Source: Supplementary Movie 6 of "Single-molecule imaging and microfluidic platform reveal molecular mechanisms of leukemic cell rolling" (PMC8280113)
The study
The authors perfuse live human blood-forming progenitor or leukemic cells through a microfluidic channel whose surface is coated with recombinant human E-selectin, an adhesion protein normally found on the vessel lining. They use fluorescence imaging to follow the cell membrane and the cells' selectin ligands (CD44 and PSGL-1) during rolling.

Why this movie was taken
It shows several KG1a cells (a human leukemic progenitor line) rolling in one field, with no inhibitor or knockdown mentioned for this movie. CD44 on the cell surface is labelled with an Alexa-Fluor-647-conjugated antibody (clone 515); it is the only label, shown in a black-blue-white scale where brighter means more signal. Wide-field fluorescence, single panel. Shear stress 4 dyne cm-2 (0.4 Pa). Scale bar 20 µm. Exposure in the rolling experiments was 30 ms; the frame interval and playback speed of this movie are not stated, there is no printed clock, and many frames in the file are repeats.

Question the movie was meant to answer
What does the CD44-labelled surface of the cells look like as they move over E-selectin under flow, and how much does this vary from cell to cell?

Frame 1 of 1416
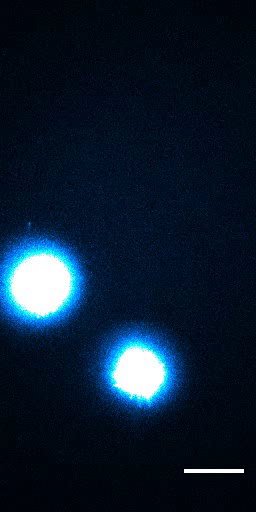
KG1a cells can roll on E-selectin because their surface glycoproteins, chiefly PSGL-1 and the HCELL glycoform of CD44, carry sialyl-Lewis-x-type sugars that the selectin binds; in human blood-forming progenitors CD43 contributes too (PMC6770432). Flow pushes the cell forward and pulls on the bonds at its rear, which break as new ones form at its front, so the cell travels far more slowly than the fluid. Blood-forming progenitors use this step to slow down on bone marrow vessels before firm arrest. In other rolling leukocytes, loaded bonds draw thin membrane tethers out of the cell, which share the force and stabilise rolling. Here the anti-CD44 antibody shows where this ligand sits while shear of 4 dyne cm-2 loads the contacts.

Two cells are in the field, apart from each other, and both carry abundant CD44: their bodies saturate the display, which hides how CD44 is arranged on them and makes their diameters look too large. A faint CD44-positive streak about 4 µm long lies several micrometres beyond one cell's bright body, with nothing visible joining the two; it is probably a small unbound fragment smeared by flow. The other cell has a more ragged margin on one side, perhaps from small surface projections. A single frame cannot show whether either cell is rolling, or which way flow runs.

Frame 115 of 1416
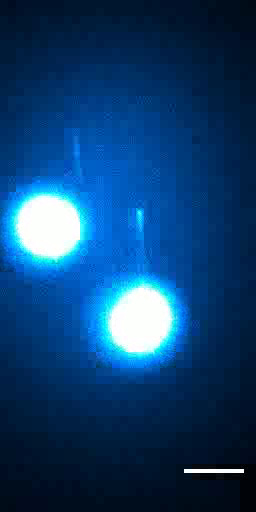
Both KG1a cells are now clearly rolling. They advance nearly 20 µm in the same direction, which is presumably downstream, and unevenly, as expected when E-selectin bonds set the pace. The ragged margin noted earlier lies at the rear and resolves into several CD44-positive spikes; the neighbouring cell shows only one or two. They are probably short tethers or stretched microvilli under load.

The cell with more spikes creeps while its rear spike tips hold nearly still, then jumps about 7 µm as the last of them are lost around frame 91. By frame 94 a long CD44-positive strand with a brighter tip extends ahead of it, at first broad and blurred, as if above the focal plane, and then sharper. Loss at the rear and appearance at the front within a few frames fit a tether that let go and swung forward to become a "sling". Rolling neutrophils do this in less than 100 ms (PMC4928115); here the swing itself is not visible.

Brief detached streaks, including the one ahead of the neighbouring cell in the first frame, vanish within a few frames, and the diffuse glow is equally brief. Both are probably unbound material or cells carried past in the flow; the glow could hide faint spikes.

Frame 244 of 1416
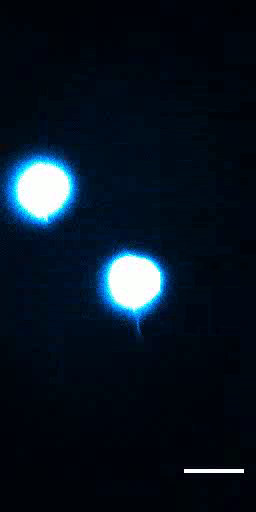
Single tethers now seem to carry much of the load, and the cell with the forward strand shows one clearly. A CD44-positive thread appears at its rear, and its far tip holds almost the same place while the body advances about 6 µm, so the thread is being stretched from a point probably bound to E-selectin. The cell's steps shorten from nearly 3 µm to about 1.5 µm meanwhile, as expected if the tether brakes it. In the current frame the thread is fainter, but the glare round both cells shrinks at the same time, so this is a dimmer or refocused image and not evidence that the tether has lost tension.

The strand ahead of this cell shortens until it is lost in the body's glare. Its tip, still at first, then moves upstream by about 13 µm, against flow, so it is not anchored; membrane tension probably reels it in, though rotation or tilting could add to the shortening. Beads along it suggest pearling of a thin membrane tube.

The neighbouring cell creeps while it bears several rear spikes, speeds up once they vanish, then slows with a single rear point, so the two cells are not in step.

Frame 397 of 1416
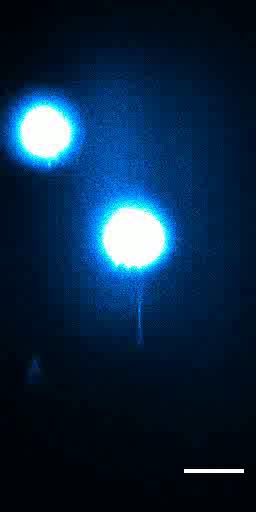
The cell with the rear thread is drawing out one long membrane tether whose far end stays bound, presumably to E-selectin. The tip barely moves while the body advances about 15 µm, so the tether lengthens from roughly 10 to 25 µm. Growth this large suggests that membrane flows in from surface folds and microvilli, and CD44 is carried into the thread.

This tether does not set the pace alone. The cell creeps 1–2 µm per sampled step while a brighter, shorter strand accompanies the thread, then advances about 5 µm within some 18 frames as that strand is lost near frame 346. Two short rear spikes then appear, and the next step is shorter, as expected if new tethers share the load.

The neighbour creeps about 2 µm per step with two or three rear spikes, jumps about 7 µm as they are lost, then slows with a single short spike. One blurred moment, when spikes cannot be counted, is a focus shift.

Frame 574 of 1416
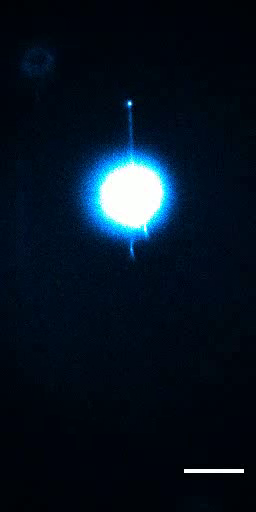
The trailing cell loses its long rear tether without lurching, because several short tethers probably hold it. The thread, about 25 µm long, disappears near frame 455, yet the next steps are only 2–3 µm. One short rear tether keeps its tip in place while the body advances about 6 µm. As it is lost, another with an equally fixed tip remains and is stretched in turn, so anchorage passes from tether to tether.

Within a few frames of that loss, a faint, broad CD44-positive strand emerges ahead of the same cell, which strongly suggests that the released tether became a sling, though its swing is unseen. Its visible tip reaches about 17 µm farther downstream over the next 70 frames, until it lies as far ahead of the cell's centre as the lost tether's tip lay behind it. The rear tethers stay sharp meanwhile, so the strand is probably straightening in the flow and sinking into focus. It then sharpens, and its beaded tip draws back upstream by about 6 µm, so it is retracting and unanchored.

The leading cell slows from about 6 to 2 µm per step while stretching a rear tether with a fixed tip. Its dimming starts on the side away from the field's centre, suggesting an illumination edge, not CD44 loss. With less glare, CD44 appears as an uneven rim; earlier spike counts may therefore be too low.

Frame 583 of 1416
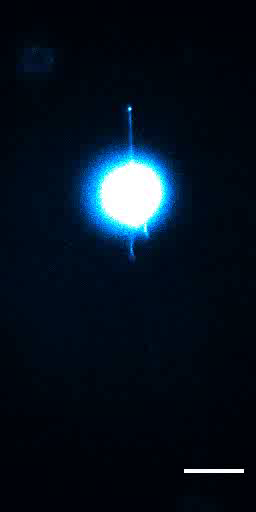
The trailing cell is almost at a standstill, and its free forward strand keeps shortening. The body advances by less than about 0.5 µm while two short CD44-positive tethers at its rear keep their length and tip positions, so they and unseen bonds beneath the cell probably balance the drag for now.

The strand's bright tip draws back upstream by nearly 2 µm in small, steady steps. Because the body is nearly still, it is not simply overtaking the strand, and rotation becomes a weaker explanation. Membrane tension is probably reeling the tube back in against the drag on it, returning membrane and CD44 to the cell.

A faint streak about 55 µm long but only about 6 µm wide appears beside the cell at one moment only. It is too narrow for a blurred cell, so it is probably a small unbound CD44-positive particle smeared by its motion: over a 30 ms exposure this would mean nearly 2 mm/s, plausible for free flow a few micrometres above the wall at this shear. The comparison shows how strongly adhesion holds the trailing cell back.

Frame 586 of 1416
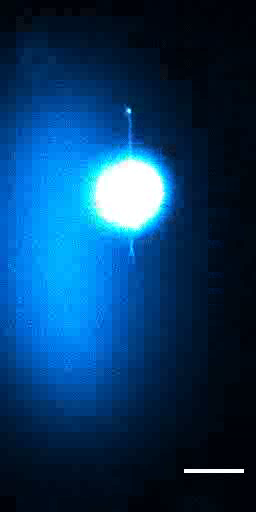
The trailing cell is still held nearly in place, and the balance between drag and adhesion has not visibly changed. Its body does not measurably advance, and its main rear tether, carrying CD44, keeps its length and anchored tip to within a micrometre. The second, shorter rear tether can no longer be made out, but because the added glow also widens the body's glare, its loss cannot be taken as bond rupture. The lack of a forward lurch also argues against a major anchor having failed.

The forward strand's tip draws back by perhaps another micrometre, continuing the slow retraction probably driven by membrane tension.

The broad glow that now spreads beside the cell is not CD44 shed or redistributed by it. It is probably an unbound labelled cell passing above the focal plane, its blur stretched along the flow. Its passage does not visibly dislodge the adherent cell.

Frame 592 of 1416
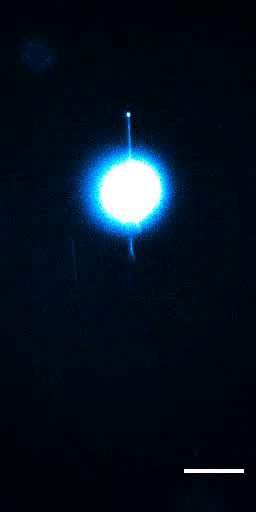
The trailing cell stays anchored and its free forward strand keeps retracting, so the passing cell did not upset the balance of forces. The broad glow vanishes within one sampled step, as expected of an unbound cell in the flow, and the trailing cell's body has crept forward by less than a micrometre since before it came.

The strand's bright tip draws back upstream by about 1.3 µm in similar small steps, much more than the body moves, which supports steady reeling-in by membrane tension.

With the glare gone, one rear tether carrying CD44 is clear and its tip holds its place. Its outer end bends, so it may not be taut along its whole length, and unseen bonds beneath the cell may bear much of the drag. The second tether does not reappear as a separate thread; it has probably merged with the small bump at the cell's rear margin, and the cell shows no slip that would mark its failure.

The faint disc ahead is probably the leading cell in weak illumination, also nearly stationary.

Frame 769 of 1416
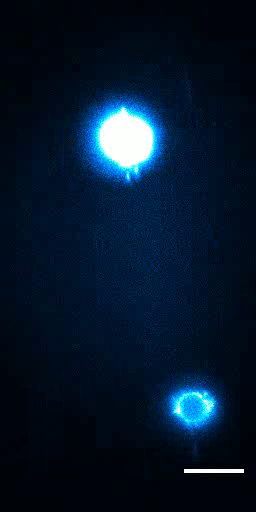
The original cell, with two fixed rear tethers, starts rolling again and stretches both as it pulls away. The longer goes from about 10 to 20 µm with its tip in place, so adhesion slows this cell without arresting it. The shorter emerges from the rear bump. The body slows to about 1 µm per sampled step as extra rear spikes appear, then takes two steps near 4 µm. The long tether is lost near frame 710, and almost at once a CD44-positive strand extends about 17 µm ahead, close to the lost tether's length. It sharpens as it probably settles toward the surface, again fitting release and forward swing, unseen. Like the first strand, which has withdrawn fully, it shortens quickly, its tip retreating about 9 µm; two short tethers now trail the cell.

A new cell rolls in upstream, already carrying a faint beaded strand ahead of it. Its steps fall from about 14 to 3 µm; a faint rear thread probably helps brake it. Its unsaturated rim shows patchy CD44, probably on microvilli or folds. Dim edge illumination prevents a comparison of CD44 amounts.

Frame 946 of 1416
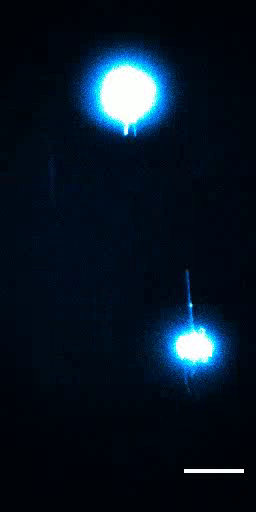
Both KG1a cells keep rolling at about 1.5–4 µm per sampled step, but with different tethers. The original cell passes its load among short CD44-positive tethers, no longer than about 6 µm. Their tips shift forward between most steps, so anchors are probably replaced often; in its last and shortest step, the remaining tips hold still.

The newer cell's rear thread is lost during a blurred interval, and a strand of about 36 µm then extends ahead. That fits release and forward swing, unseen, although it exceeds the visible thread, part of which may have been too dim. A second CD44-bright bead travels outward along the strand, about 13 µm away from the cell in 40 frames, and merges with the main bead, which hardly moves. CD44-rich membrane is therefore mobile along the tube, probably dragged by flow. The strand later shortens to about 20 µm as the body advances and the tip draws back about 6 µm. The segment beyond its main bead stays near 12 µm, so membrane is probably taken up mainly at the cell end. Meanwhile a new rear tether forms, its tip nearly fixed.

This cell saturates as it leaves the dim edge, which supports uneven illumination rather than CD44 gain.

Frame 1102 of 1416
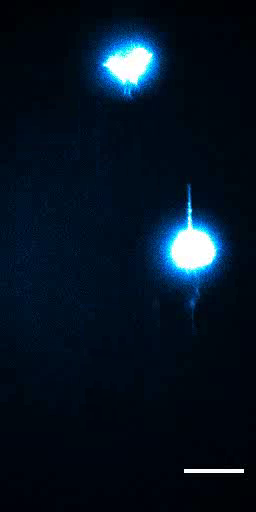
Both KG1a cells show how tether turnover sets the pace. The original cell hangs on one pair of CD44-positive tethers whose tips stay put while its body advances about 7 µm, so they stretch from about 4 to 12 µm and probably hold its steps to 1–2 µm. Both are then lost, but the body moves only about 2–3 µm because two short tethers already lie at its rear. Its angular outline at the dim field edge may expose uneven CD44 rather than a true shape change.

The newer cell stretches its rear tether to about 16 µm, then lurches about 13 µm within roughly 10 frames as that tether disappears, so nothing else was carrying much load. What stops it is a new beaded tether whose far tip lies where the body's rear edge had been, probably a bond hidden under the cell that tightened only as the cell slipped. This tip holds nearly fixed, and steps fall to 2–3 µm.

Its old forward strand is lost in the body's glare during the lurch. A new one emerges afterwards as a diffuse cone and sharpens to about 17 µm; its reach from the cell's centre matches that of the lost tether, though the swing is unseen. Its tip holds still while the body approaches, so it may have touched down and bound.

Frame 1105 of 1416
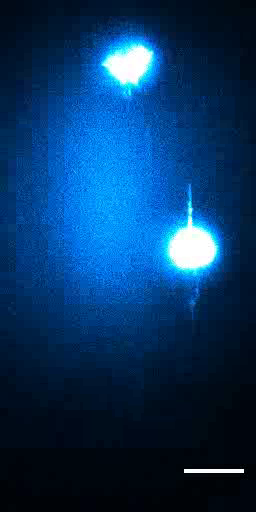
Both KG1a cells stay held by their adhesions, and the newer cell creeps by no more than a few tenths of a micrometre over this short interval, so drag and the E-selectin bonds remain closely balanced. The newer cell keeps its beaded rear tether in nearly the same place, and the original cell's outline is unchanged. The rear tethers' faint ends are harder to see against the added glow, so their apparent shortening is not evidence of bond rupture.

The newer cell's forward, CD44-positive strand keeps its tip in place to within about half a micrometre. Earlier forward strands visibly drew back while their cell was held, so this is compatible with the tip having bound the surface, but the interval is too brief to exclude slow retraction.

The broad glow beside the cells is probably another unbound, labelled cell passing out of focus, as before, not CD44 released by either adherent cell. Neither cell is visibly dislodged.

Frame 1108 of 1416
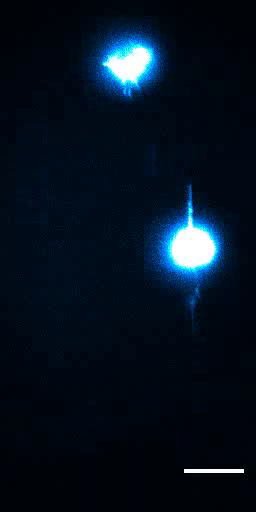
Both KG1a cells remain held by their adhesions. The newer cell has crept only about half a micrometre since before the glow, at an unchanged pace, so the glow's passage left the balance between drag and bonds intact. The glow has gone completely within this short interval, which supports an unbound labelled cell carried off by flow rather than CD44 released from either cell.

With the background dark again, the newer cell's rear tether is traceable to about 20 µm behind its body, confirming that its apparent shortening was lost contrast, not bond rupture. It kinks at its bright, CD44-rich bead, so it may not be evenly taut; a second anchor or a side branch there is possible, and unseen bonds beneath the cell probably share the load.

The original cell shows two or three short rear tethers, about 3 µm long, consistent with load shared among several anchors.

The newer cell's forward strand still keeps its tip in place, so it may be bound, but the interval is still too short to exclude slow retraction.

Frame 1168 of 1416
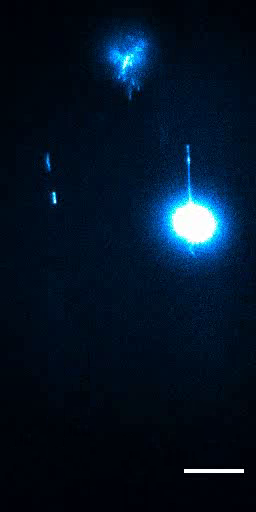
The newer cell stays slow while its main rear tether turns over. The tether's far end and bead hold nearly still as the body advances about 3 µm, so the near segment stretches. Loss of the tether near frame 1140 costs only about 3 µm, unlike the earlier 13 µm lurch; a short rear thread and hidden bonds probably take up the load.

About 10 frames later, a beaded CD44-positive strand extends roughly 26 µm ahead, close to the lost tether's length, fitting release and forward swing, again unseen. Its tip then draws back about 5 µm, fast at first and slowing, while the body hardly moves, so this strand is unanchored and being reeled in. The older forward strand had kept its tip fixed as the body approached by nearly 6 µm, strengthening the case that it was bound; the new strand now overlies it.

The original cell creeps only about 2 µm while several short rear tethers keep their tips in place, sharing the load. Its body dims but the tethers do not, as expected at a steep illumination edge. With less glare, its CD44 appears patchy, supporting uneven surface distribution.

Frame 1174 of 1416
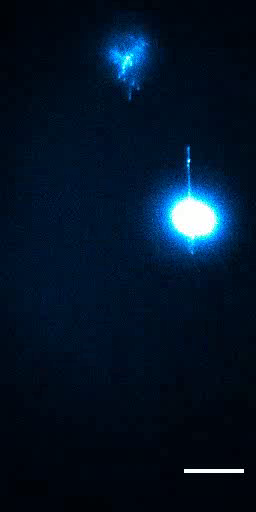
The newer cell is creeping forward on a short rear tether that loads as it goes, which supports the idea that this thread took over when the main tether was lost. The body advances nearly 2 µm in small steps while the CD44-positive thread's tip holds its place, so the visible thread lengthens from about 3 to 5–6 µm. The tip is probably bound to E-selectin, and hidden bonds may share the drag.

The new forward strand shortens by about 2 µm, mostly because the body moves toward it. Its tip and bead shift back together by no more than about half a micrometre, which continues the earlier withdrawal at a slower pace. It is therefore probably still retracting, more gently as its initial pull relaxes, rather than bound.

The original cell is held still: its rear tethers and its patchy CD44 pattern keep their positions, so no rotation is detectable. Another broad glow comes and goes beside both cells, probably an unbound cell passing out of focus, without a visible lurch in either.

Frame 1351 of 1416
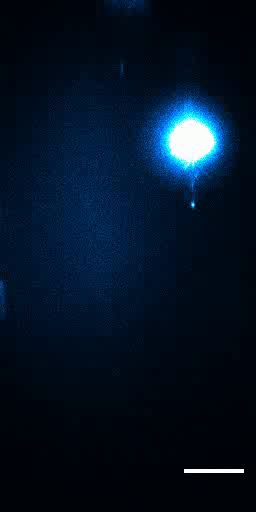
The newer cell keeps rolling about 26 µm in all, with speed tracking which rear tether holds it. It takes steps of about 3 µm on a short rear tether, then lurches about 9 µm as that anchor is lost near frame 1240. A thread with a CD44-bright tip is next seen behind it and stretches by roughly 8 µm; steps fall to about 5, then 1–3 µm. The tip creeps forward by nearly 2 µm, so its anchorage may be slipping or rebinding.

Its forward strand keeps retracting: the tip withdraws about 4 µm upstream while the bead-to-tip segment stays near 4–5 µm, suggesting uptake at the cell end. The lurch then hides it in the body's glare. From about frame 1320 another strand, faint and broad and so probably above the focal plane, emerges ahead of the cell and reaches farther downstream, as an earlier sling did.

The original cell advances about 3 µm per step into the dim edge, its anchored tips holding through some steps and being replaced farther forward in others. The last CD44-positive segment stays almost fixed as the body leaves, probably the end of a tether whose connecting part is too faint to see.

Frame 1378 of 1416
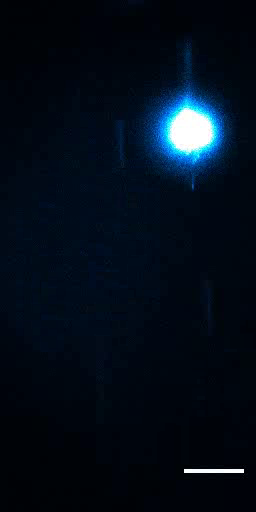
The newer cell keeps creeping forward as its load passes from one rear tether to another. The tether with the CD44-bright tip holds that tip still at first, so the slipping suggested earlier does not continue, and is then lost. The body advances only about 1 µm in that step and roughly 3.5 µm overall. A shorter tether with a nearly fixed tip, about 5 µm closer to the cell, remains and stretches slightly as the body leaves. It probably takes up the load with hidden bonds, unlike the recent 10 µm lurch.

A forward strand over 20 µm long changes from a faint, broad band to a sharper CD44-positive line, probably as it settles toward the surface and into focus. It is already faintly present before the bright-tipped tether goes, so it probably arose from an earlier release.

The original cell's isolated segment disappears and the cell fades at the dim edge; whether its tether broke cannot be told. A transient glow, probably an unbound cell, dislodges nothing visibly.

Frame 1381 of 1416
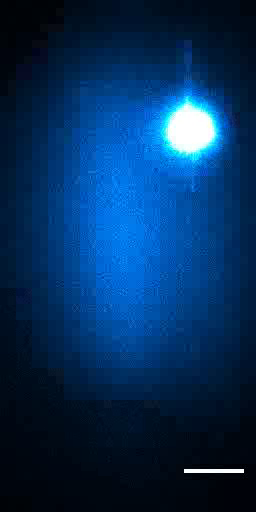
The newer KG1a cell stays held by its adhesions and creeps by no more than about half a micrometre, so drag and bond forces remain closely balanced over this short interval. Its short rear tether, carrying CD44, is still faintly traceable to the same tip position, which suggests that this anchor has neither slipped nor broken. The thread looks weaker only because of the added background, and hidden bonds beneath the cell probably share the load.

The forward strand also reaches about as far ahead as before. Any retraction is too small to resolve here, so the strand could be bound or simply withdrawing slowly.

The broad glow beside the cell, roughly 100 µm long and drawn out along the flow, is probably another unbound, labelled cell passing out of focus rather than CD44 released by the held cell. Its passage causes no visible lurch. The original cell cannot be seen, so its adhesion can no longer be judged.

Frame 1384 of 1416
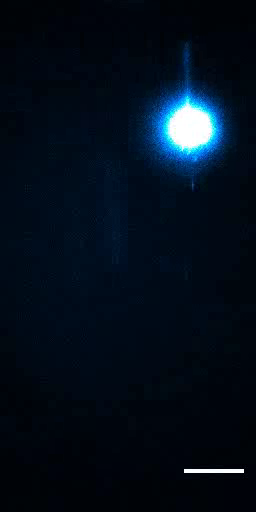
The newer KG1a cell is still held by its adhesions, and the glow's passage left the balance between drag and bonds intact. The cell has crept forward by about 1 µm since before the glow, the same pace as earlier, so it is rolling slowly rather than stopped and shows no lurch. With the background dark again, the outer few micrometres of its rear tether stand out as a thin CD44-positive thread whose tip has kept its place, confirming that the anchor did not slip or break while it was hard to see. The inner part is lost in the body's glare, so the load on it cannot be judged.

The forward strand, again sharp and about 20 µm long, keeps its tip within roughly half a micrometre, so it may be bound or retracting too slowly to resolve.

The glow vanishes almost completely, as expected of an unbound labelled cell carried off by flow, not CD44 released by the held cell.

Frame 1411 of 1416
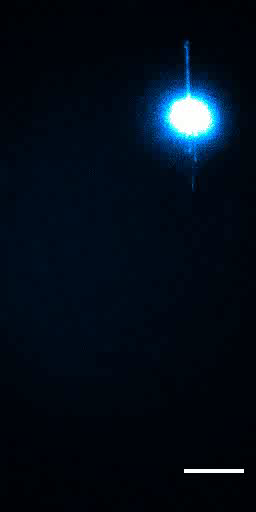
The newer KG1a cell rolls forward again, but slowly, because several rear tethers probably share its load. The body advances about 4 µm in small steps of roughly 0.5–1 µm, then pauses. The longest CD44-positive thread keeps its far tip in place throughout, so it is stretched by about the same amount. Closer to the cell, a second thread and probably a third emerge from the body's glare as it moves away; their bright ends also hold still. These are probably separate E-selectin anchors, and no visible tether is lost, which fits the absence of a lurch.

The forward strand's tip stays put to within about half a micrometre while the body approaches, so the exposed strand shortens by 2–3 µm. Binding at the tip is now more plausible, but slow retraction remains possible. Strand and rear thread blur and sharpen together, so the sharpening I earlier attributed to settling may partly have been focus. The saturated body's flatter outline cannot be read as deformation.

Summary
KG1a cells roll because flow pushes them forward while sugar-bearing ligands such as CD44 and PSGL-1 bind E-selectin, loading bonds at the rear that must break before the cell advances. In this movie CD44-positive membrane tethers form much of that brake. Times are frame numbers, since no clock is available.

By frame 115 both starting cells roll unevenly, creeping while rear spikes are present and jumping when they vanish. By frame 397 one cell has stretched a tether with a fixed tip from about 10 to 25 µm; its loss near 455 causes no lurch, because shorter tethers remain. That cell nearly stalls from 574 to 592, then resumes. A third cell enters by 769, lurches about 13 µm near 994 when its main tether is lost, but moves only about 3 µm at a similar loss near 1140. The other cells leave or fade; the third still creeps at 1411 on several rear tethers. After several losses a strand appears ahead within about 10 frames, probably the released tether swung forward as a sling.

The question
The movie answers this partly. CD44 covers the bodies and extends along rear tethers with nearly fixed tips and along beaded forward strands (583, 1102, 1411). Where dim edge illumination removes saturation, CD44 looks patchy (769, 1174). All three tracked cells bear tethers, and two also show forward strands; none is visible on the leading cell before it dims. Tether number, length and turnover vary: the original cell later shares load among short tethers (946, 1108), while the newer cell often depends on one long one (1102). Variation within one cell over time is about as large. CD44 amounts cannot be compared, because most bodies saturate and illumination is uneven, and three cells are too few for population claims. Without an unperturbed comparison for PSGL-1 or a knockdown, CD44's contribution to binding is not shown.

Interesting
First, tether redundancy may determine whether a cell lurches. Losses with no other visible long tether cost about 7 µm (91), 13 µm (994) and 9 µm (1240). Losses with other rear threads in view mostly cost 1–3 µm (455, 710, 1081, 1140, 1357), although one cost about 5 µm (346). I am moderately confident, since bonds beneath the body are hidden. In neutrophils on P-selectin, each tether break gives a microjump (PMC4928115). Simultaneous footprint imaging (TIRF) with unsaturated tether imaging, over many ruptures, would test redundancy.

Second, forward strands are probably slings that are either reeled in or bind again. They follow rear tether losses near 91, 455, 710 and 1140, and after the last three their reach roughly matches the lost tether. Some first look blurred while rear tethers are sharp, as if they start above the surface and settle. Tips withdrew upstream around 140–220, 535–630, 720–770 and 1150–1237, whereas others held still around 1066–1147 and 1384–1411. Retraction is fairly certain; the swing and the rebinding are not. Faster imaging could catch the swing, and blocking E-selectin or chelating calcium should free bound tips.

Third, tethers and strands carry CD44-bright beads (1102, 1174), and withdrawal shortens mainly the cell-end segment. One bead ran outward about 13 µm and merged with another (829–874), so at least some beads are mobile and cannot be fixed anchors. Beads could be pearled membrane or CD44 clusters; confidence is low. A membrane dye alongside CD44 would separate extra membrane from clustering, and perturbing actin or membrane tension would test the uptake.

